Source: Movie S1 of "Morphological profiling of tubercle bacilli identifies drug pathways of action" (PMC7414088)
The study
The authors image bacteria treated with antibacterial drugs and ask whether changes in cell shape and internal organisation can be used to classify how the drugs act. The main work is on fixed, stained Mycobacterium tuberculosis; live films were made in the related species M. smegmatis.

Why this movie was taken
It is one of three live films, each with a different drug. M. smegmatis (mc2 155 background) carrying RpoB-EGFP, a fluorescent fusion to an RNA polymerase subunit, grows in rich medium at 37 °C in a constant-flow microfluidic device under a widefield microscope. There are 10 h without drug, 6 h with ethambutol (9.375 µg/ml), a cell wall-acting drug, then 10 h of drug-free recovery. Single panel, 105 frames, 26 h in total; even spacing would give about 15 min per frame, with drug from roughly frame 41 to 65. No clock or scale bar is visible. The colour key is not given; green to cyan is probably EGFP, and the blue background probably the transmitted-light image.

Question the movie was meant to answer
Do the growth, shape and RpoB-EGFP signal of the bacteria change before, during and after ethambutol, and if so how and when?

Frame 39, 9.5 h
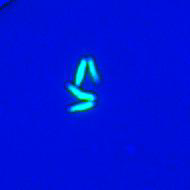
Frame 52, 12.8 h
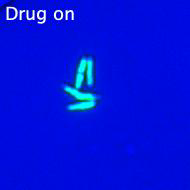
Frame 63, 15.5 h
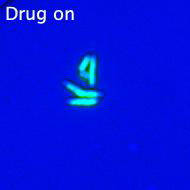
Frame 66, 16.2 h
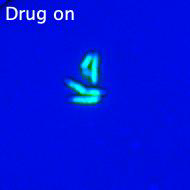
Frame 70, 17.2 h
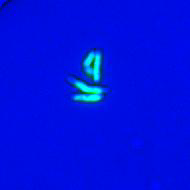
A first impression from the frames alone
The bent cell may keep elongating through most of ethambutol while its polymerase territory does not follow. Seen: comparing the outline, not the polymerase, the bent cell's tip-to-tip span rises roughly 1.3 to 1.4-fold (rough sheet reading) between 10.2 and about 16-17 h, then is flat to 26 h. The other two undivided cells gain less. Much of the gain is in the hinge arm, as a dim extension beyond RpoB-EGFP. Known: the Emb enzymes that ethambutol blocks supply polar wall, and in other mycobacterial work the older pole usually grows faster. Here the extending hinge pole is the younger one (born at 6.0-6.2 h), which is unexpected. Inference: polar growth may be uncoupled from nucleoid expansion, so polymerase area would understate growth under the drug and growth would stop near washout rather than at 12.5 h. Main alternative: the tip tilted into view or its outline sharpened.

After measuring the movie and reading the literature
Bacterium may lengthen slightly under ethambutol; evidence weak
One of three bacteria measured under a wall-blocking drug seems to lengthen by roughly 6 to 23 percent during treatment, but the size depends on how the outline is drawn, and its empty ends appear mainly when the RNA polymerase signal later retreats.

The tests that would settle this cannot be run: there is no wall label, membrane dye, z-stack or mock medium switch, and only one ethambutol film. Of the tests I could run, several went against the finding.

Three undivided bacteria could be measured under the drug. Only one, the bent cell, shows an outline gain that continues through treatment with both ways of drawing the wall, and the two disagree on size: 1.23-fold with a fixed threshold, 1.06-fold with one scaled to local contrast, then 1.33 or 1.17 just after washout. About four pixels of this arrive across the medium switch. Its sister, on the scaled measure, gains early and then plateaus. The right vertical cell ends the drug at its starting outline length, while its polymerase zone expands.

The hinge arm is not special. Both arms gain equally on the fixed measure; on the scaled one the hinge does not gain during drug. The polymerase zone of the bent cell does stop expanding at about 11-12 h, and falls from about 16.5 h, mainly in the left arm. But the scaled gap between outline and polymerase closes during drug and opens only as the polymerase retreats. The fixed measure gives a modest widening from about 12 h. One rifampicin cell shows a similar outline gain, with polymerase drawing back from 34 to 22 pixels, so an empty end is not particular to ethambutol and need not mean new wall.

Is any of the gain real? The outline method follows growth well in the two uncrowded pre-drug cells, but failed in the crowded bent cell just before drug. Wall contrast more than doubles over the window, and walls stop on 16-pixel colour-block edges. Against a pure artefact, a gain survives equal blurring of all frames, and the tip looks further past the sister in luma. I lean, at about even odds, to slow, tapering elongation exaggerated by the outline. That it is wall, that it sits at the younger pole, and that the polymerase signal marks the nucleoid are untested.

A growing young pole would not be surprising: new poles take off after about three hours, and this one was about four hours old by the first reader's timing. The nearest opened work finds that ethambutol blocks apical growth in relatives while growth continues more slowly. The source paper measures nothing in these films; all four figures and the movie captions were checked. What remains is one cell with a small, uncertain gain: low interest.

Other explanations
1. Detection artefact (contrast, focus, colour blocks, crowding), little or no growth after about 11.5 h: about 35%. For: contrast more than doubles, walls end on block edges, hinge slope in drug is zero with the scaled threshold, step at the medium switch, similar apparent gain in a rifampicin cell, sister plateaus. Against: gain survives blurring.
2. Tilt coming flat: about 10%. For: dim, blurred hinge tip at frames 44-58. Against: both arms gain with the fixed threshold. No z-data.
3. As first written, sustained young-pole growth uncoupled from nucleoid expansion: about 5%. For: fixed-threshold hinge outline 0.78 px/h versus EGFP 0.18+-0.11. Against: with the scaled threshold the bent cell's outline-EGFP gap is 6.5 px at 36-39, 0.5 at 60-63, 9.5 at 68-71; in the right vertical cell EGFP catches up with the outline; rifampicin also gives empty ends.

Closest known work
PMC5296602 (opened, passages), nearest: ethambutol blocks apical growth but not division in C. glutamicum and M. phlei; growth continues at a reduced rate and cells round up. Same: growth slows without stopping at once. Differs: species, no polymerase marker, growth at division sites. Left as new: only a possible small polar gain in 1 M. smegmatis cell.
PMC6978421 (opened, passages): untreated M. smegmatis new poles lag 2.9+-0.8 h, then grow fast, so growth at a pole about 4 h old is not unexpected.
PMC12065818 (opened, passages): microfluidic M. smegmatis mc2 155 with ethambutol among the drugs; growth-rate differences detectable in under 1 h. Area growth, not poles or polymerase.
PMC8433163 (opened, passages): M. smegmatis microfluidics with a different drug.
PMC6761567, PMC11148388: search openings only, nucleoid changes under drugs.

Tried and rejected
Fitted bend as landmark: it slides (left EGFP arm jumps 16-20 px), so I rely on totals. Early control runs with a short search range saturated and were redone; cell tracking lost in a check was also redone. Hinge tip versus sister EGFP end: 4.9 -> 7.3 px fixed but 5.2 -> 4.6 scaled by 60-65, undecided. Low EGFP threshold (30) shows no hinge extension, 21.2 -> 22.0. My earlier wording that the rifampicin outline changes little was wrong: measured gain is about 1.12-1.18x, with frame scatter 1.2-6 apart from noisier fixed-threshold windows. Needed but cannot be run here: wall label, membrane dye, z-stack, mock switch, uncompressed data, more ethambutol cells.

